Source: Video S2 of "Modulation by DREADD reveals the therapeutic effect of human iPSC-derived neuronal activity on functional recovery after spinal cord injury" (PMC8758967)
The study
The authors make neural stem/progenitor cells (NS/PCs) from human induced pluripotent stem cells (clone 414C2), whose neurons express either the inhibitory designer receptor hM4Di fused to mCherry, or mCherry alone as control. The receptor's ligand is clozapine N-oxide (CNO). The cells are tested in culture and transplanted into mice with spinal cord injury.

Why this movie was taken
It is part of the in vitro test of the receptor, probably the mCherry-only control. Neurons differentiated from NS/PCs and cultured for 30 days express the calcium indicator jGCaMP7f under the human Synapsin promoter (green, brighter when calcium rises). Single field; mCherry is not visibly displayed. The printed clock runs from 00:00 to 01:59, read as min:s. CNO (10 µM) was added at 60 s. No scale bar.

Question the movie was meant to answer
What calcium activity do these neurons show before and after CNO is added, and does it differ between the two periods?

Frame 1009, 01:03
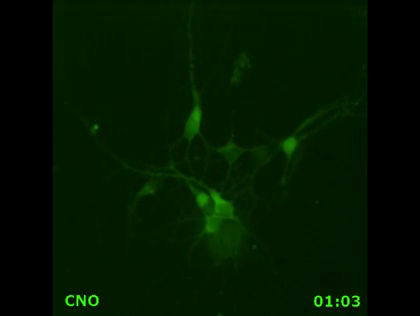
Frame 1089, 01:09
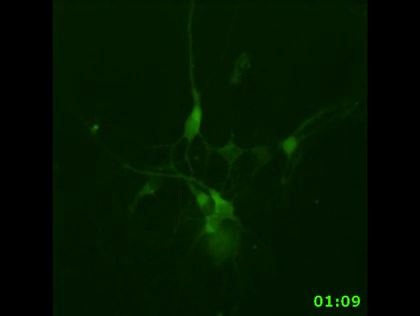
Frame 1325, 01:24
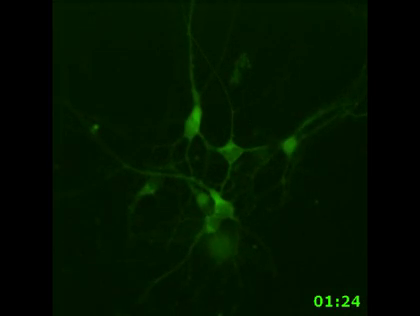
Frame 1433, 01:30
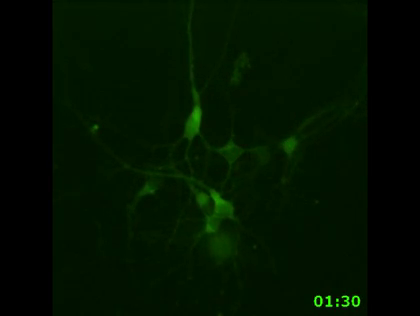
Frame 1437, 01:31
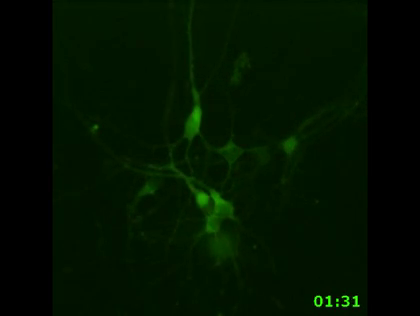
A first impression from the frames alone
Four neurons with different baseline rhythms share a pause after CNO, in what is probably the receptor-free control. Seen: two cells that made small rises every few seconds and two that burst intermittently all stop within seconds of the addition. They restart at different times: hooked near 75 s, bright round near 81 s, multipolar near 82 s, small round near 91 s. The bright round soma drains to about half its signal while the inactive debris holds its brightness, so a focus change does not explain it. Known: CNO should have no designer receptor in mCherry-only neurons, but it can act off-target or convert to clozapine. Inference: a disturbance from the liquid (shear, temperature, dilution of transmitter or ions) or an off-target action could reduce shared drive. If the line is really hM4Di, this would be partial, transient inhibition. It matters because the same pause would contaminate a short post-CNO window in the test movie.

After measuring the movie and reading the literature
Four of five control neurons pause after addition
In one culture lacking the drug's receptor, four of five measurable neurons showed no calcium events for 14 to 30 seconds after the drug was added and then restarted one by one, but without a drug-free addition the cause cannot be known.

The decisive test, adding vehicle alone, is not in the paper's movies and cannot be run here. What follows is one control field and one addition.

The question was whether neurons without the designer receptor pause when its ligand arrives. The field is the receptor-free control: Figure S2B shows these cells, and the other movie is a different field.

Four of five assessable neurons pause. Two made small calcium rises every few seconds and two burst every 9 s or so. After the addition at about 60 s they restart at 74.2 s (hooked), 80.2 s (bright round), 81.4 s (multipolar) and 89.9 s (small round). Outside the masked flash their joint silence lasts 11.9 s against 5.2 s before, and no shuffle of the earlier trains reached it. Rising pixels outside the bipolar cell fall about twentyfold. Debris holds its brightness after background subtraction, nothing moves, and planted full-size events are recovered.

Several measurements weaken this. The fifth neuron, the bipolar cell, kept fluctuating, perhaps more than before. In an unbiased tile count 74 of 86 active tiles were silent in the pause, but 65 of 86 were also silent in a window starting at 17 s, before any addition. The claim therefore leans on the two fast cells; with the strictest threshold the hooked cell had one longer gap earlier. Half-size events would have been missed. The bright round cell was already declining, and raw debris did dim with the background.

The cause is untested. All four cells restart with no washout described, and the addition visibly stirred the well, dropping a floating cell beside the cluster. I favour a handling effect at about 50%, with chance overlap of quiet spells at about 28%. CNO at 10 uM binds native receptors, but recovery in its presence and undiminished array counts argue against it. The array example shows a brief increase at CNO, which also counts against a general mechanical silencing, although it was recorded in medium, not HBSS.

In the hM4Di movie 12 of 13 cells are silent from 2 to 22 s after addition and 5 of 13 never restart. In these two movies, early silence does not separate the lines; persistence does. The paper's one-minute comparison stands, though its control fall (4.9 to 3.5 events/min, p=0.053) might include such pauses.

The paper plots the gap in Figure S2B without describing it; its example labels appear exchanged. Transient disturbance after medium exchange is known over hours (PMC13731081). What remains is a useful control caveat.

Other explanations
1. Chance overlap of spontaneous quiet spells plus an existing downward drift (~28%). For: 65 of 86 active tiles silent at 17-29 s, intermittent cells quiet together then, bright round sliding from 45 s, one addition, 60 s baseline. Against: the fast cells kept firing in that earlier spell (longest joint gap 5.2 s) and no pre-addition shuffle reached 11.9 s; shuffles cannot model a slow change of state.
2. Off-target CNO action at 10 uM (~15%). For: >50% displacement at 12 receptors, sub-uM Ki at alpha1A, H1, M1, 5-HT2A, 5-HT2B (PMC6418145). Against: 4 of 4 recover with drug present; mCherry array counts do not fall.
3. Optical artefact (~5%). For: the background dip overlaps the pause; small events could be missed. Against: no shift, debris held after subtraction, full-size events recovered; three cells restart while background is still low.
4. The movie is hM4Di (<2%). Excluded by Fig S2B and by mmc2 being a different field.

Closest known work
Nearest: PMC8758967 (source, opened): same field, a pooled non-significant fall and plotted gaps. Left as new: only the description that 4 of 5 neurons share a reversible 14-30 s pause in this one field.
PMC13731081 (opened): medium exchange transiently perturbs firing of human iPSC networks; same kind of handling effect, but arrays, half-medium exchange, and recovery over hours.
PMC6418145 (opened): off-target binding of 10 uM CNO; no neuronal activity.
PMC6791830 (opened): calls for DREADD-lacking controls; no dish recordings.
PMC10968310 (abstract only): PIEZO1 agonist transiently increases firing; opposite sign.
Ten searches, titles and abstracts only, found no report of such a pause.

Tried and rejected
Focus, drift and bleaching as cause of the fall. Loss of detectability, rejected for full-size events only. Low-threshold detection on debris and dot gave false small events, so those counts were not used. The 17 s joint gap of a check was replaced by 11.9 s because it spanned the flash. My earlier '13 of 13 stop' for hM4Di was narrowed to 12 of 13 silent from +2 to +22 s. CNO-label timing in mmc2 failed; the background jump was used. Cluster and floating-cell area set aside.

